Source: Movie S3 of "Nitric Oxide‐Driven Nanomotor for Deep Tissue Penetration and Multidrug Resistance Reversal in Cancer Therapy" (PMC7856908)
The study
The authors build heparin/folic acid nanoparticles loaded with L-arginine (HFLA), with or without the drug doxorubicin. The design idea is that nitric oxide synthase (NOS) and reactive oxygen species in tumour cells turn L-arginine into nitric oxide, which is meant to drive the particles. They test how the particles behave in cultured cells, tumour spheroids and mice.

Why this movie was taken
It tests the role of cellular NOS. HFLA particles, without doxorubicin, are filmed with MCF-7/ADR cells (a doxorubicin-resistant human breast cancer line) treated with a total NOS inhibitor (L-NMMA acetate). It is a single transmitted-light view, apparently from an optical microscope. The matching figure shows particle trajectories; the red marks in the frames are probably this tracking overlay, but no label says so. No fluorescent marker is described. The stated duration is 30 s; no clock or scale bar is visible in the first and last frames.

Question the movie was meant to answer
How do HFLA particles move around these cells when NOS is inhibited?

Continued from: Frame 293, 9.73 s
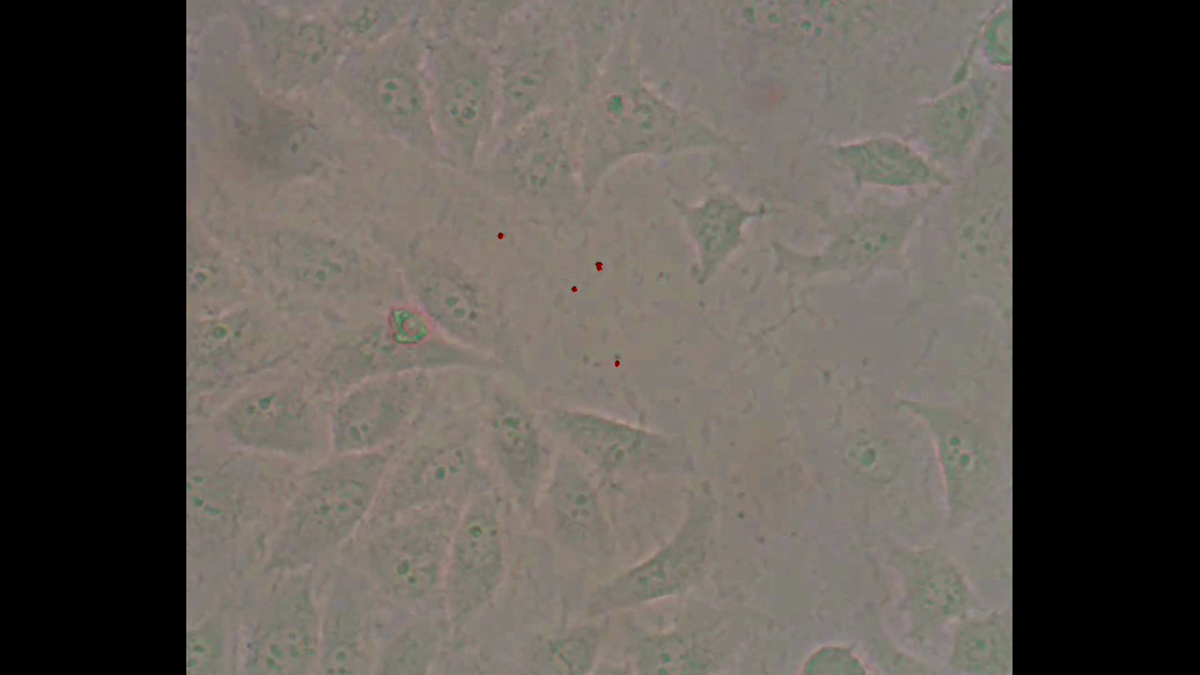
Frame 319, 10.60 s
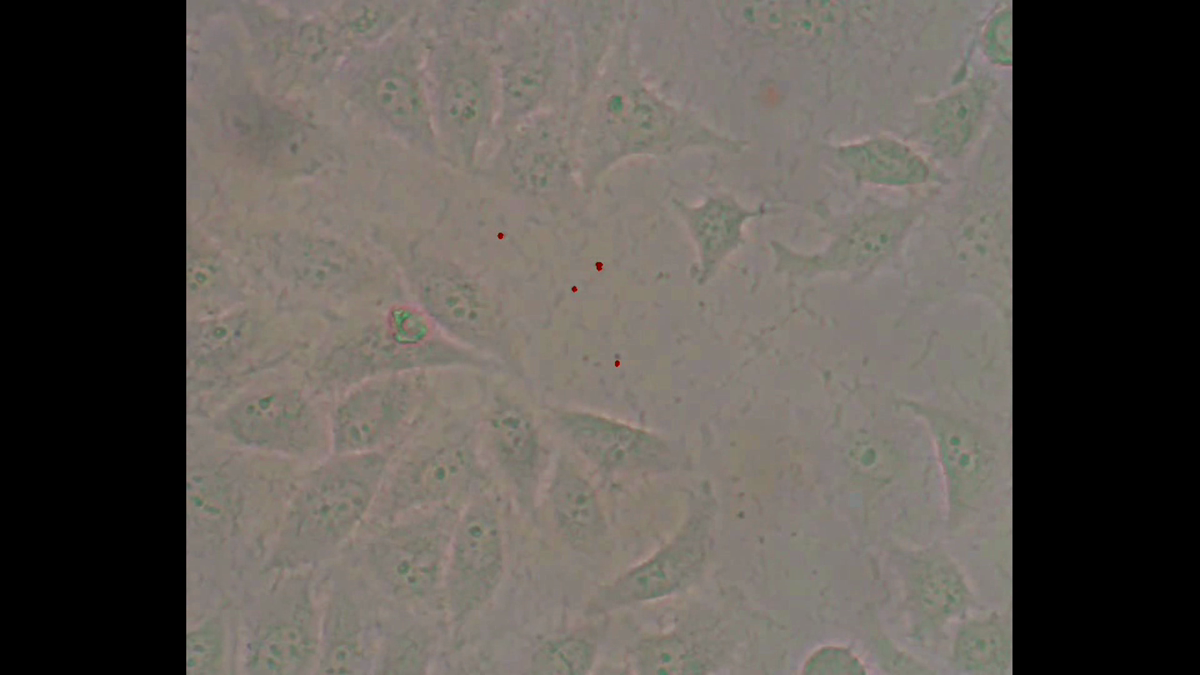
The HFLA particles or aggregates remain held under L-NMMA: none of the four tracks extends in this 0.9 s, and the untracked granule above the lowest track keeps its spacing, while the blurred bodies overhead drift another tenth of a cell length. Cell-surface binding seems an unlikely restraint, because the marks lie beyond visible cell edges, where folate receptors or heparin-binding proteins on the membrane should not reach them. Thin lamellae or matrix left on the dish could still be present unseen, so attachment to something on the dish remains the best guess. If so, these particles report poorly on propulsion, with or without NOS.

The refractile body also keeps its angular outline. Blebs in dying cells typically swell over several seconds to tens of seconds, so the absence of visible protrusions over about 10 s gives weak evidence against vigorous blebbing, but a late dead cell or a rounded mitotic one both remain possible. The spread cells do not visibly change.

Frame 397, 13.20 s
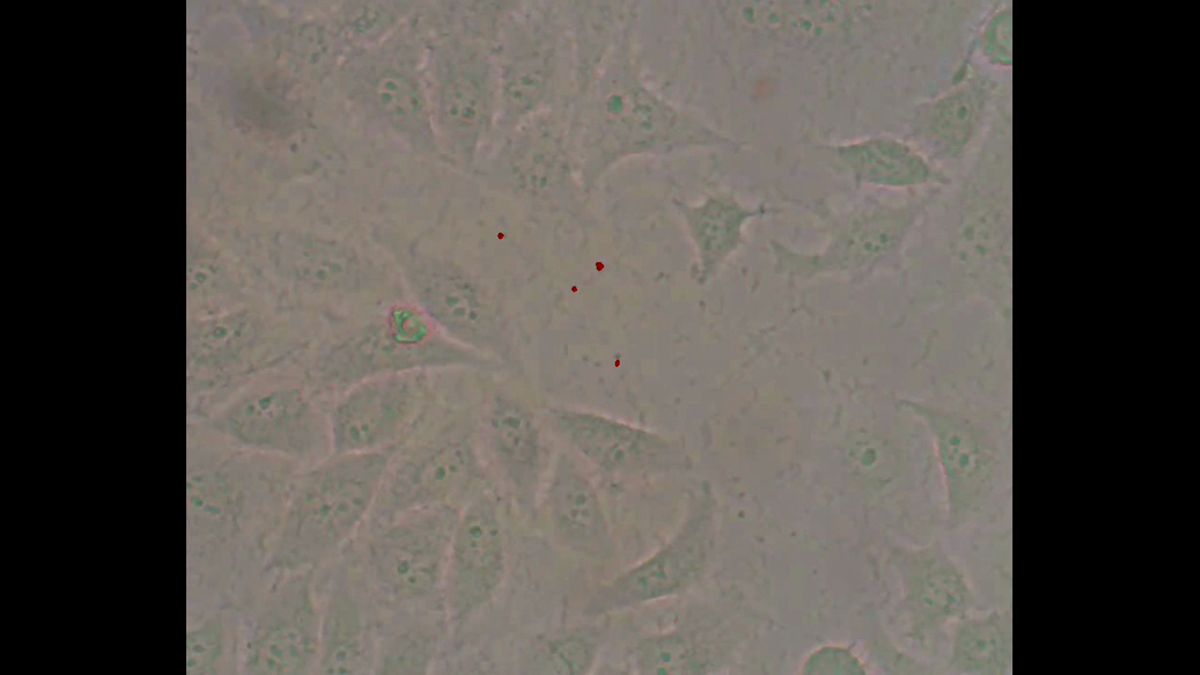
The HFLA particles or aggregates stay confined under L-NMMA while floating material continues to drift past the attached cells. The shadow beside the upper-left cells slides about a quarter of a cell length, leaving its nearby granule uncovered, and the broad blur in the cell-free space moves about a third. The smudge above the star-shaped cell moves about a tenth in roughly the same direction.

These bodies have kept the same general course since the first seconds, covering several micrometres here, too far for diffusion at that size, so weak convection in the medium is the likely cause. Dust in the optics would be expected to stay fixed or move as one. The shadow is now slowing as it darkens, as expected if it is sinking into slower fluid nearer the dish. Flow would be slower still within a micrometre of the dish, so the particles' failure to follow does not prove binding; the case for tethering rests on their restricted Brownian motion.

The track nearest the star-shaped cell fills out slightly, at most a small local step. The cells and refractile body do not visibly change.

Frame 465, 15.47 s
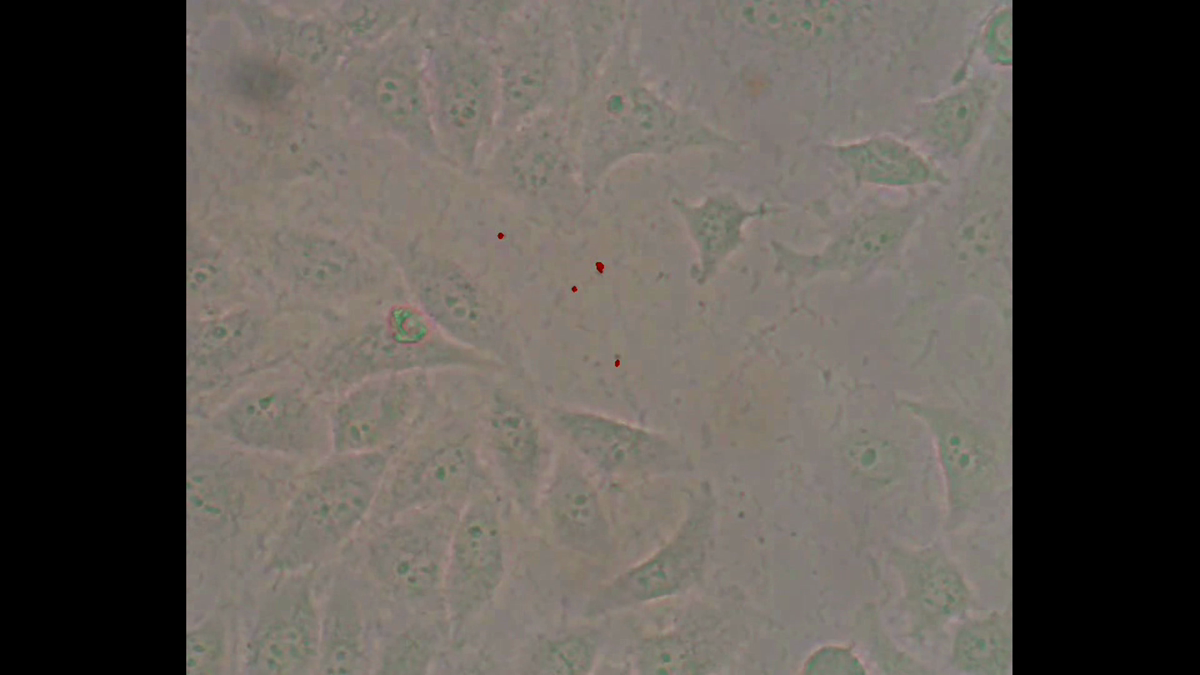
The HFLA particles or aggregates remain confined under L-NMMA, although the one nearest the star-shaped cell may be less firmly held than the others. Its track gains a little on the side toward the lower cells, probably well under a micrometre, while the other three show no clear growth. A loosely bound particle can rock about its contact, and a drawn track keeps every rare large excursion, so its footprint can creep outward without propulsion. Residual NO production could add to such rocking, but nothing here separates the two.

The shadow beside the upper-left cells moves on by about a seventh of a cell length, slower than before, and looks more compact. The broad blur crossing the cell-free space keeps its pace and covers about twice that distance; the smudge above the star-shaped cell moves least and at a different angle. Such unequal movements favour floating material at different heights in weak flow, slower near the dish. The cells and refractile body do not visibly change.

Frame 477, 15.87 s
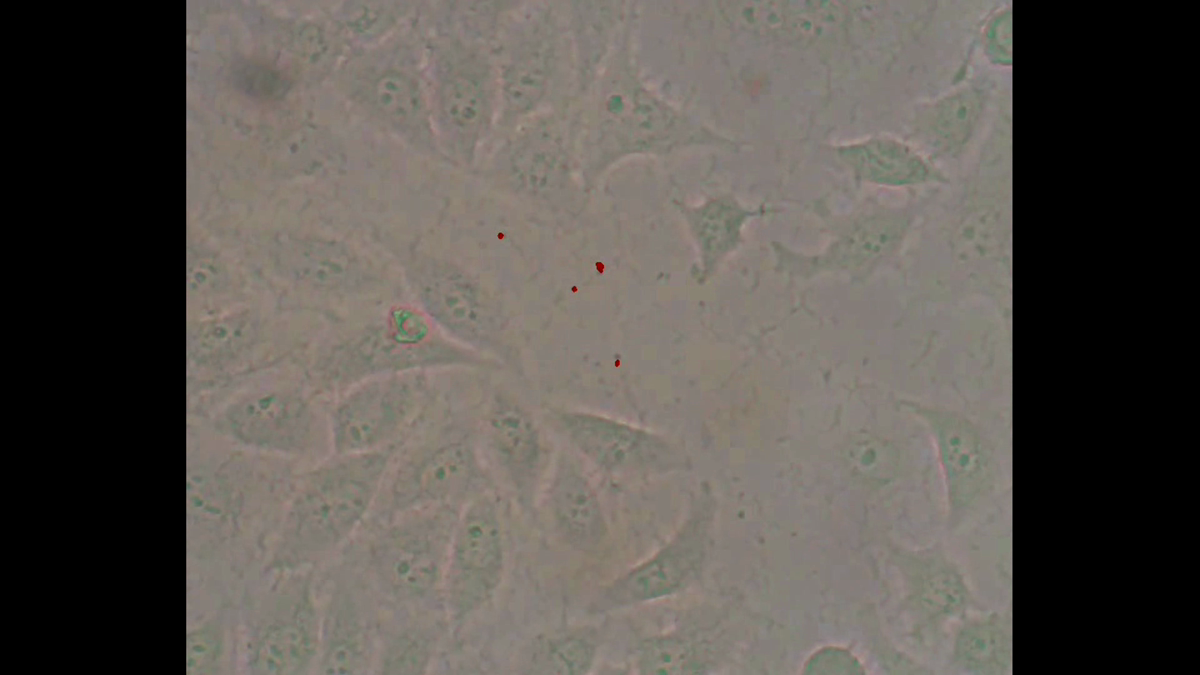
The HFLA particles or aggregates stay confined under L-NMMA: none of the four tracks extends in this 0.4 s, and the granule above the lowest track keeps its spacing. A tethered particle typically samples most of its small range quickly and then retraces it, so a track with no new growth is what binding predicts over so short a time.

NOS is also a slow enzyme, typically making from less than one to a few NO molecules per second. Even without inhibitor, visibly driving a particle would probably need many NOS molecules close to it, and these particles lie away from visible cell bodies. Their stillness therefore says little about how well L-NMMA is working.

The shadow beside the upper-left cells looks sharper and advances by only a few percent of a cell length, in line with its slowing drift, so the interval is too short to add much about flow. The cells and refractile body do not visibly change.

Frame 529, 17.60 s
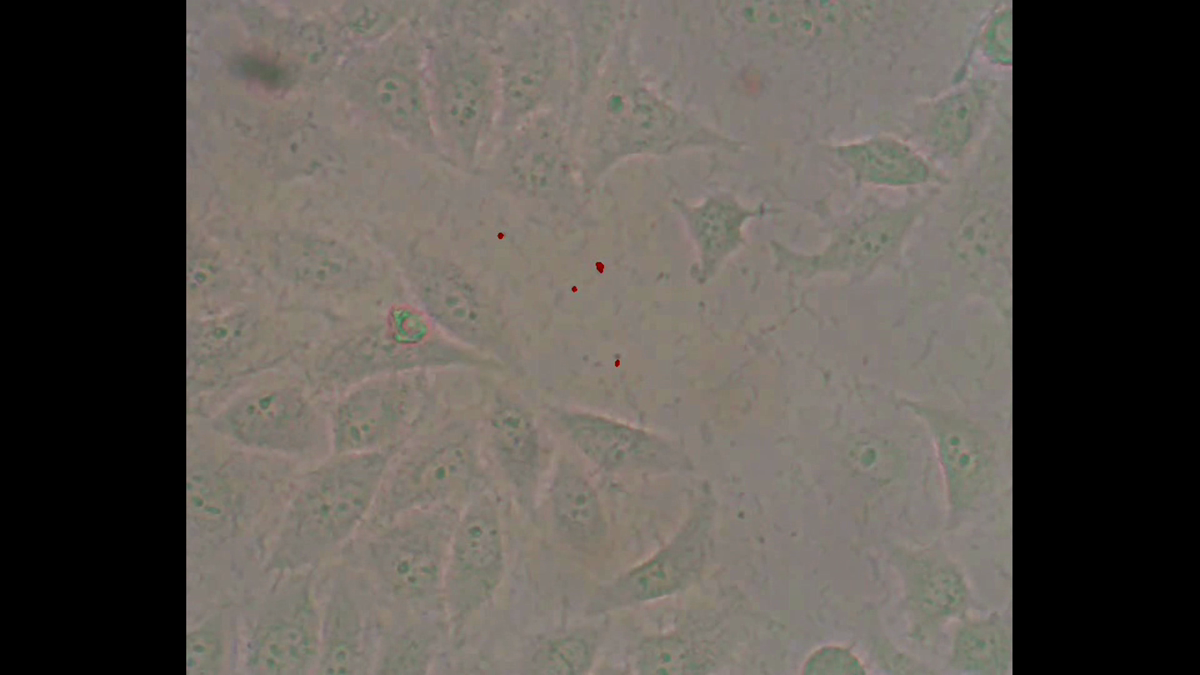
The floating body near the upper-left cells is probably drifting through the medium and nearing the focal plane, while the HFLA particles or aggregates stay confined under L-NMMA. Over 1.7 s its shadow moves steadily away from the fixed granule by roughly a tenth of a cell length, and it darkens and sharpens from a rounded blur into a slanted streak. Dust in the optics would not be expected to change focus and shape while the cells stay sharp. The body could be a clump of debris or a shed cell fragment; detached cells typically settle at several micrometres per second, so sinking is plausible. Its identity and height remain guesses.

The broad blur in the cell-free space, still far from focus, moves nearly twice as far in the same time, as expected if it floats higher in faster fluid. None of the four tracks extends, and the granule above the lowest one keeps its spacing. Material moving overhead while these particles stay put still fits dish contact and says nothing about NOS. The cells and refractile body do not visibly change.

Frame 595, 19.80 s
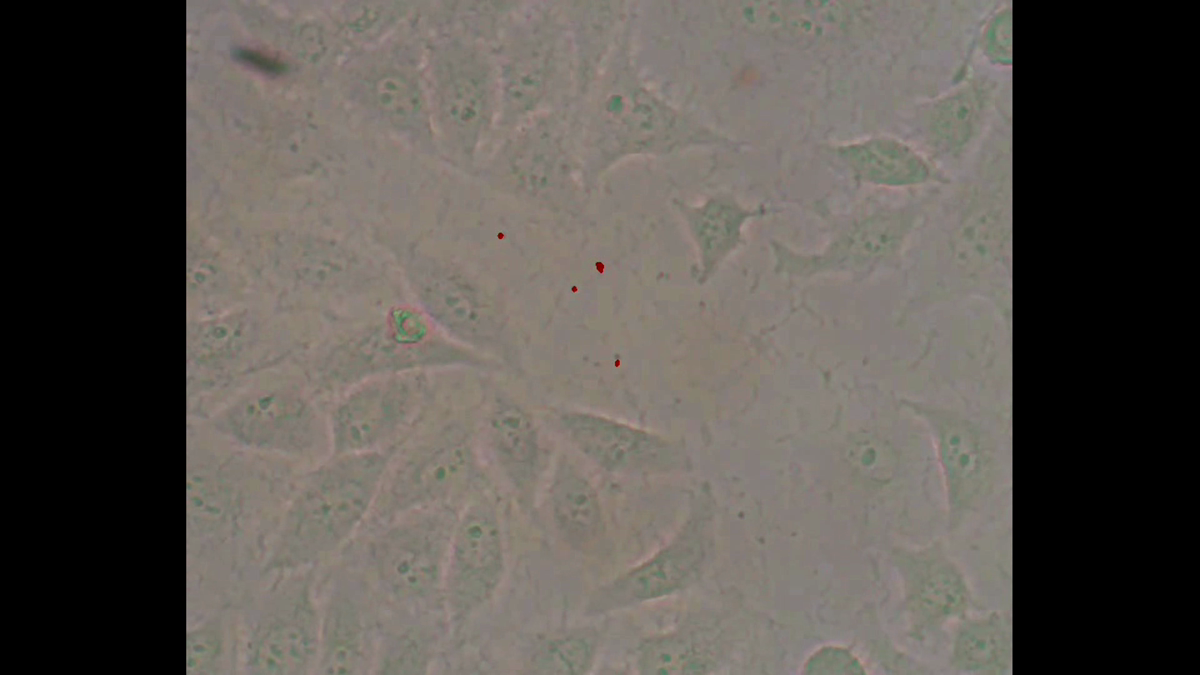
The floating body near the upper-left cells is probably still sinking toward the focal plane, while the HFLA particles or aggregates stay confined under L-NMMA. Over 2.2 s it sharpens steadily from a smeared streak into a narrow rod, roughly half a cell long, and creeps about a tenth of a cell length farther from the fixed granule. It travels at about a third of the speed it had near 10 s, whereas the broad blur in the cell-free space has hardly slowed. That contrast fits a body settling into the slow fluid near the dish while the flow above persists.

The rod's tilt barely changes, as expected if it is rigid: Brownian rotation of a rod that size typically takes minutes. Its sharp edges suggest a fibre, crystal or other debris rather than a shed cell fragment, since membrane-bound fragments usually round up.

None of the four tracks extends, and the granule above the lowest track keeps its spacing, so these particles still look held at the dish. The rod's slow motion needs only sinking and weak flow, with no NO propulsion. The cells and refractile body do not visibly change.

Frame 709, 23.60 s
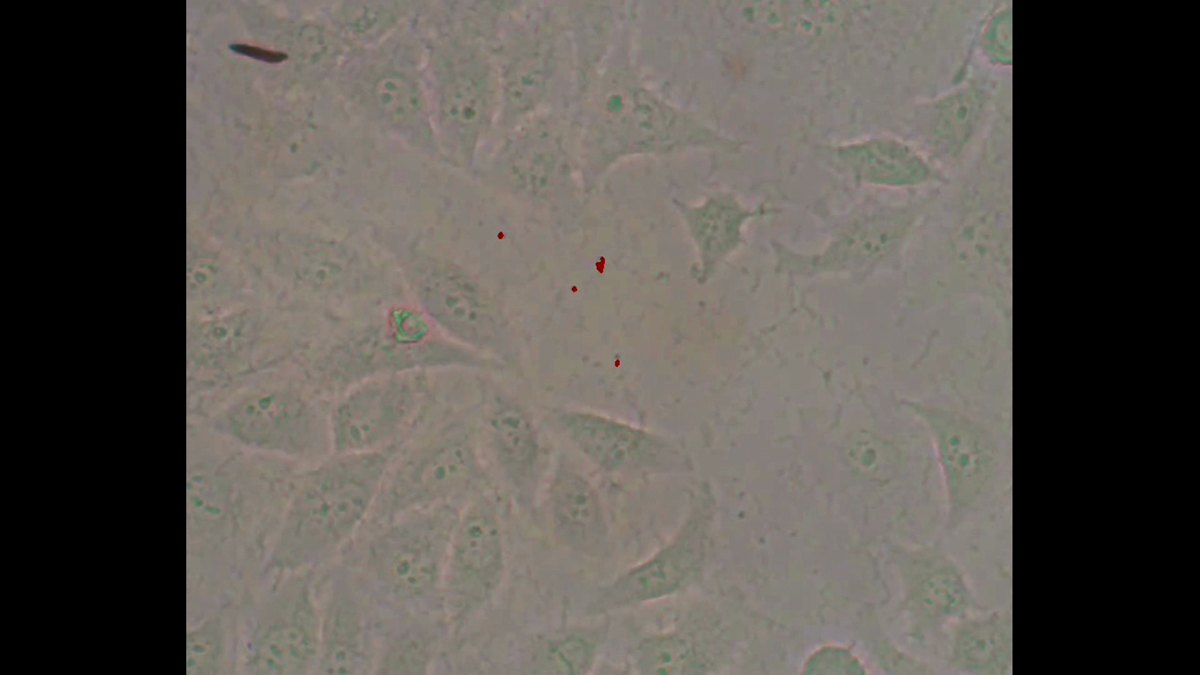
The HFLA particle or aggregate nearest the star-shaped cell makes its clearest move yet under L-NMMA, while the other three stay confined. From about 21.5 s its track extends stepwise away from the lower cells into a second lobe, probably adding 1-2 µm. Stage drift cannot explain this, because the cells and other tracks hold still. My plateau reading therefore no longer suits this particle: it may be partly released, on a longer tether, or a larger aggregate diffusing slowly near the dish. Free diffusion alone could cover this distance, so the move is not evidence of residual NO propulsion.

The rod by the upper-left cells now has sharp, tapered edges, so it has probably come near the cells' focal plane. It drifts slightly farther from the fixed granule and turns by roughly 7°, which weak shear or contact at one end could cause. The broad blur in the cell-free space moves almost half a cell length and the smudge above the star-shaped cell about a tenth, both in broadly the same direction. The particle's excursion shares part of that direction, so flow might also nudge it if loosely held. The cells do not visibly change.

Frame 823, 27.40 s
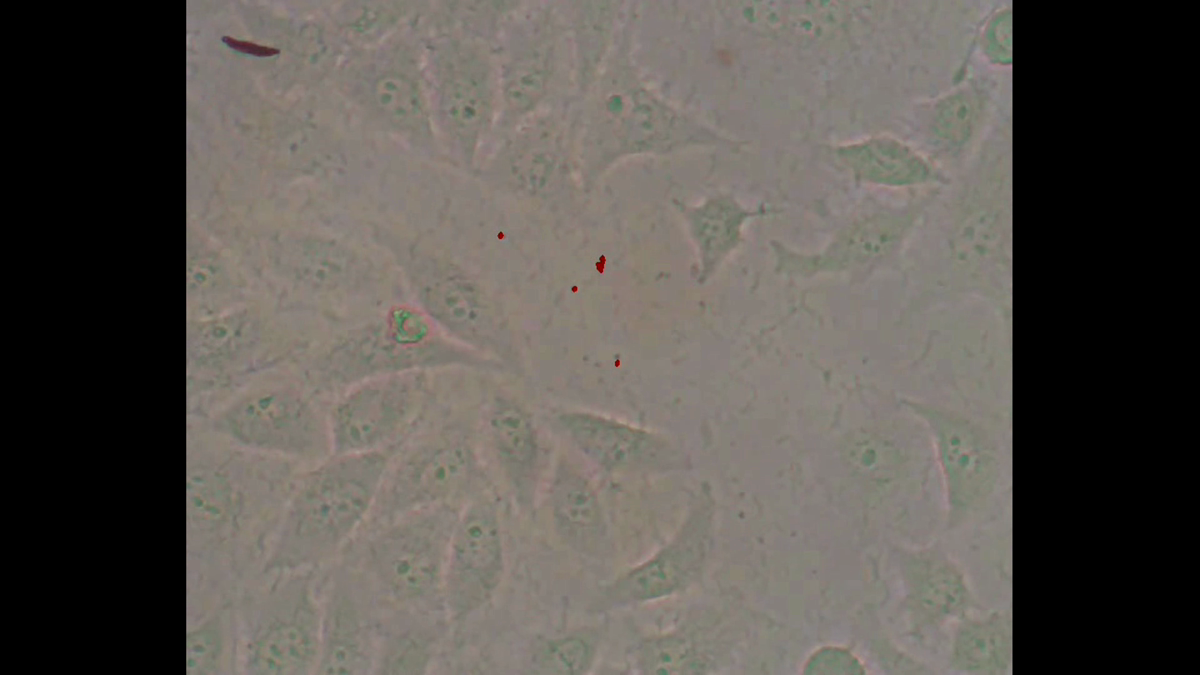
The HFLA particle or aggregate nearest the star-shaped cell finishes its excursion under L-NMMA and then pauses. Its upper lobe gains probably half a micrometre more by about 25.7 s and the track fills in between the lobes; after that it hardly grows, so the particle is probably revisiting ground rather than making a directed run. That suits slow Brownian wandering or a loose tether, and gives no sign of sustained NO-driven motion. The other three tracks do not clearly grow.

Flow above the cells persists. The rod and the blurred smudge above the star-shaped cell drift in nearly the same direction, the smudge about one and a half times as far, while the broad blur in the cell-free space covers half a cell length, about five times the rod's distance. That ranking fits bodies at increasing height in fluid that moves faster away from the dish, so the marked particles, near the dish, should feel little flow. The rod now shows a gentle curve, which clearing focus, rolling or bending could reveal. The cells do not visibly change.

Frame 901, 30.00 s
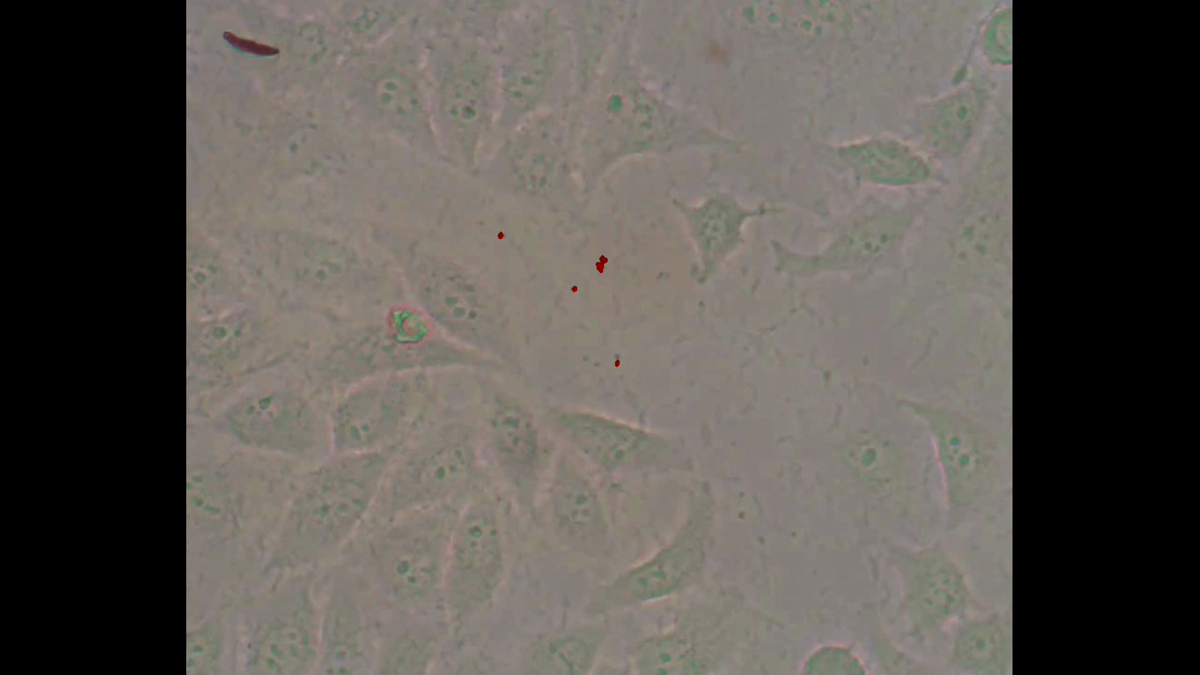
The HFLA particle or aggregate nearest the star-shaped cell resumes small wandering under L-NMMA. By about 29 s its upper lobe widens toward that cell, probably by under a micrometre and across the earlier excursion rather than along it. Such a turn fits slow Brownian motion or a loose tether better than a steady push. It also goes against the sideways course of the floating bodies, so flow is unlikely to have caused it, although the broad blur now passes within half a cell length. The other three tracks do not grow.

The floating rod pivots by a few degrees about its end nearer the cells, while the smudge drifts several times farther. They no longer move in step; that end of the rod may have touched down, with weak flow swinging the rest.

Over 30 s, a free particle of 200-500 nm would typically diffuse 10-20 µm, but these tracks span a few micrometres at most. The tracked HFLA therefore shows no sustained propulsion with NOS inhibited, yet aggregation or dish contact could explain that equally well. Attributing it to NOS loss requires matched uninhibited cells. The cells show no visible acute injury.

